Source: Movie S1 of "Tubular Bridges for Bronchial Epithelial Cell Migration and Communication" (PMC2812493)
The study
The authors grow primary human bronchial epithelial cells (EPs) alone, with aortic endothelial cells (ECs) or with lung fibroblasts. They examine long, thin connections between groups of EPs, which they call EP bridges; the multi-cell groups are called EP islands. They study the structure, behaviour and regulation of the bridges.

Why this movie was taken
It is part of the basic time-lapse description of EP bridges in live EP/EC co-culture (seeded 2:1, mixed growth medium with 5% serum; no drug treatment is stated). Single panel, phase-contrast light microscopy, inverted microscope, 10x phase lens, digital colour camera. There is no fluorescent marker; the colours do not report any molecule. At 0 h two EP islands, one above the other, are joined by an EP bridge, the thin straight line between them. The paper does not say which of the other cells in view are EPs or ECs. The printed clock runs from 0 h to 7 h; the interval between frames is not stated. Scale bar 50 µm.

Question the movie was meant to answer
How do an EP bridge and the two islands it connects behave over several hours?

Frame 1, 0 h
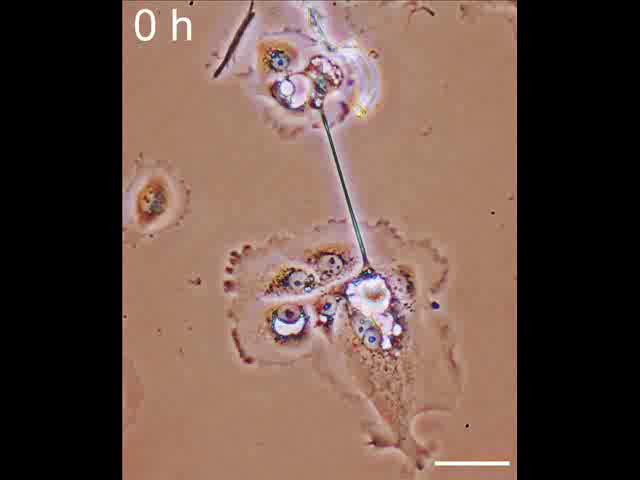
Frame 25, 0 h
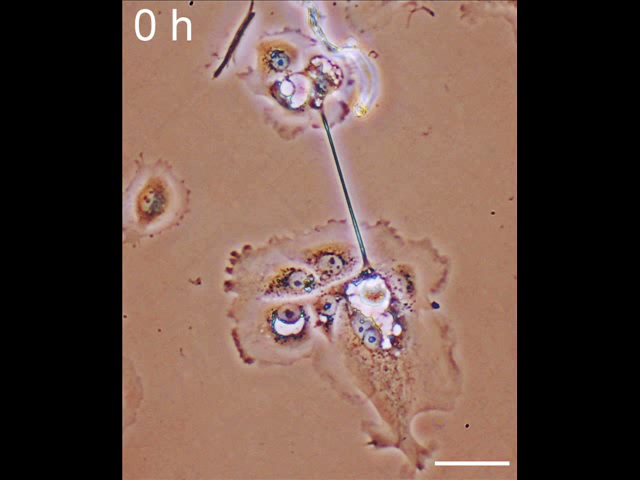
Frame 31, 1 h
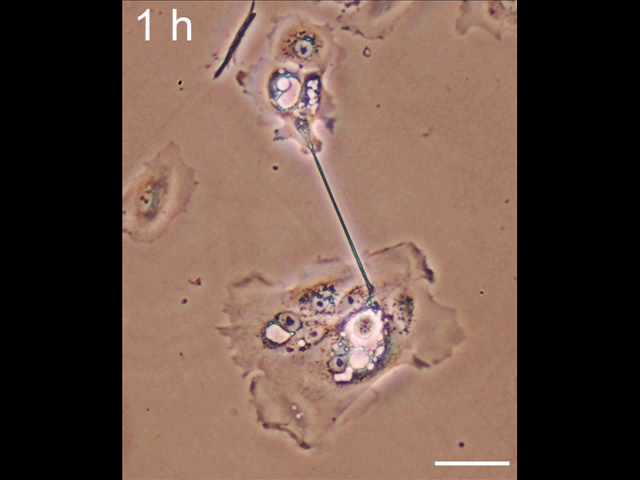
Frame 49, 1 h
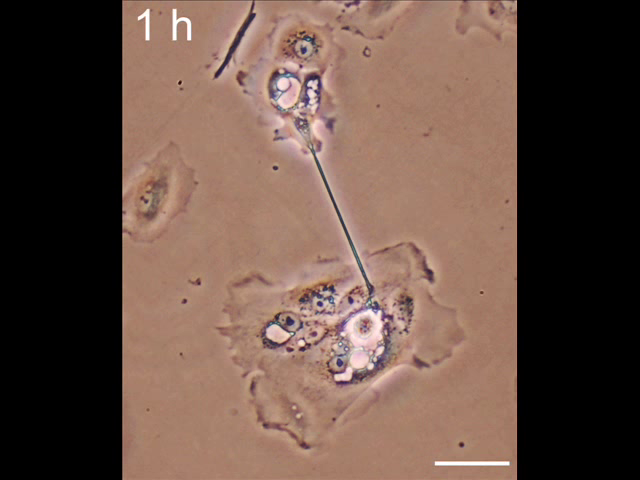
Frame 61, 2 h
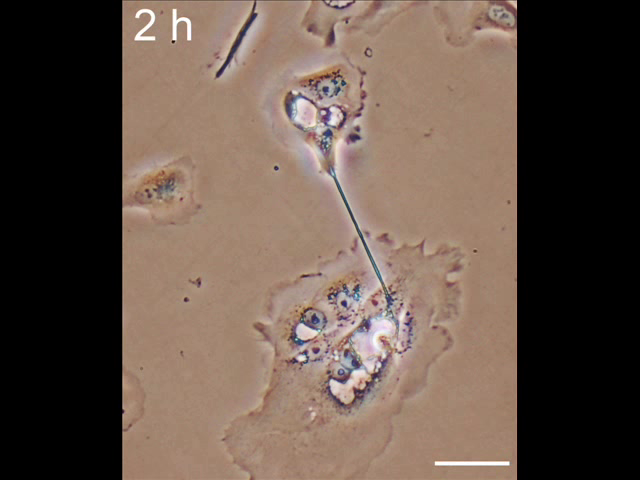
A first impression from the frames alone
The lower island may turn as a group, which could carry a new cell under the bridge. Frames: seen from above, several cells move around the island centre in the same sense. The giant-vacuole cell goes from the flank to the far end between 0 and 3 h. Between 3 and 6 h the cell with the nucleus-cupping vacuole passes across the bridge line along the side facing the upper island, and the small vacuolated cell goes from the flank to that side. My notes read these paths as independent neighbour exchange; a partial clockwise turn is a simpler reading of their shared direction. Established knowledge: small epithelial groups can rotate collectively. Inference: rotation would explain why the bridge swung over neighbouring cells and how another cell came to sit at its end. The cells do not turn by equal angles, so shear or ordinary rearrangement remains possible.

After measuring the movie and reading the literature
Bridged lung cell island turns while islands merge
In one movie of two small groups of airway cells joined by a thin bridge, all six cells followed in the lower group circled the group's centre clockwise by 60 to 147 degrees over six hours, and little turning was seen in the last hour as the groups merged.

The test that would settle this, tracking every few minutes in bridged and unbridged islands, cannot be run: Movie S1 has only six different images in 7 h. Within that limit the turning of the lower island is there. That it carried a new cell under the bridge is only partly supported.

Six lower-island cells can be followed by vacuoles, nuclei and granules. About the island centre, 6 of 6 move clockwise, by 44 to 90 degrees at 3 h and 60 to 147 at 6 h; one rotation explains 88% and 86% of their relative movement. The result survives leaving out any cell and swapping the two look-alike cells. Random paths rarely give so large a mean turn (p 0.001 to 0.008), though shared sign alone is weak evidence (p 0.04). It is a sheared flow, not a disc: the first two hours are mostly deformation, some single steps are zero or backward, and one cell orbits without its own axis following. Between 6 and 7 h, as the islands join, net turn is -2 degrees.

Elsewhere the picture is mixed. The S1 upper island turns clockwise by 3 h, with only three or four cells, then partly back. In Movie S5, 6 of 6 cells of an island turn counterclockwise, mostly before the bridge-leading cell arrives, but a stretched cell crosses that island. The S6 right island gives no clear turn (p 0.07 to 0.08). A free pair in S6 turned 68 degrees and partly back, which cannot test coherence. So 1 of 2 trackable larger islands in other movies repeats it.

The cause is untested. By hand arithmetic, a pull along the bridge would turn the lower island the opposite way at 0 to 2 h, which speaks against bridge tension as the driver (inference from positions).

Between 3 and 6 h a small vacuolated cell replaces the giant-vacuole cell at the bridge end. Of its sideways shift, 32 of 36 um is translation of the island; of its upward shift, 25 of 45 um is movement within it. The giant cell's tip moved about 10 um while the bridge end moved about 53 um. Turning may help place the new cell, but the bridge also left the old one, unfilmed.

The source paper, in the passages and figures opened (3, 4, 6, S2), describes contraction and merging, not turning. The nearest known result is rotating free T84 colonies, in either direction and suppressed by merging (PMC9943890). What remains new is the setting, in one bridged pair.

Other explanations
1. Independent neighbour exchange, about 10%. Against: 6 of 6 net clockwise, mean p 0.001-0.008. For: sign test only 0.04, several single steps zero or backward.

2. Shear or stretch of a migrating island as the sole cause, about 15%. For: affine fits explain 74-87% at 0-1 and 1-2 h against 28-30% for rigid rotation. Against: the affine fit still contains 106 deg of rotation over 0-6 h.

3. Bridge pull as a contributor, about 15%. Against: hand arithmetic from the a check and 14 positions gives a pull along the bridge a counterclockwise torque on the lower island at 0, 1 and 2 h, opposite to the turn, and near zero at 3 h; S5's island makes two thirds of its turn by 1 h, before the bridge-leading cell reaches it. For: at 6 h the same arithmetic gives clockwise torque, and for the upper island weakly clockwise at 0 h. Tension itself was not measured. A dark stretched cell crosses the S5 island, so S5 is not a clean unbridged control.

4. Identity swap across 3-6 h, about 5%. V, G and S keep distinctive vacuoles, count stays six; P1/P2 swap leaves the sign.

5. Stage rotation or drift: not supported, fixed debris and scratch.

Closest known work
PMC9943890 (opened, passages): freely expanding T84 epithelial colonies rotate without confinement, clockwise or counterclockwise equally, most in small round clusters; rotation fades near 60 um diameter and is suppressed in large irregular clusters made by merging. Same: small unconfined epithelial group turning one way. Differs: cancer cell line, disc-like, persistent; here primary bronchial co-culture, sheared, translating, bridged and short-lived. What is left as new: only the setting (bridged primary bronchial islands).
PMC4686989 (abstract opening only): model of coherent rotation under confinement.
PMC6904747 (abstract opening only): keratinocyte colony motion.
PMC2812493 (source, opened by passages): bridge contraction and island merging, no rotation in passages read.
Searches on bridges or nanotubes with cluster rotation gave no match.

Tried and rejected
Rejected: stage drift or rotation; P1/P2 swap as the source of the shared direction; one cell driving the result (leave-one-out); a rigid disc. Withdrawn from my first version: that a bridge is shown not to be needed (the S5 island is crossed by a stretched cell, and the S6 doublet cannot test coherence), and that the doublet counts as a repeat. Mixed result kept: S6 right island -22, -11, -64, +4, -22, -29, p 0.07-0.08. S4, one 0.5 h step: 6 of 8 cells slightly clockwise, rigid 5 deg, uninformative. Not done: S2 and S3 tracks, S7, repeat tracking by a second observer, any force measurement.

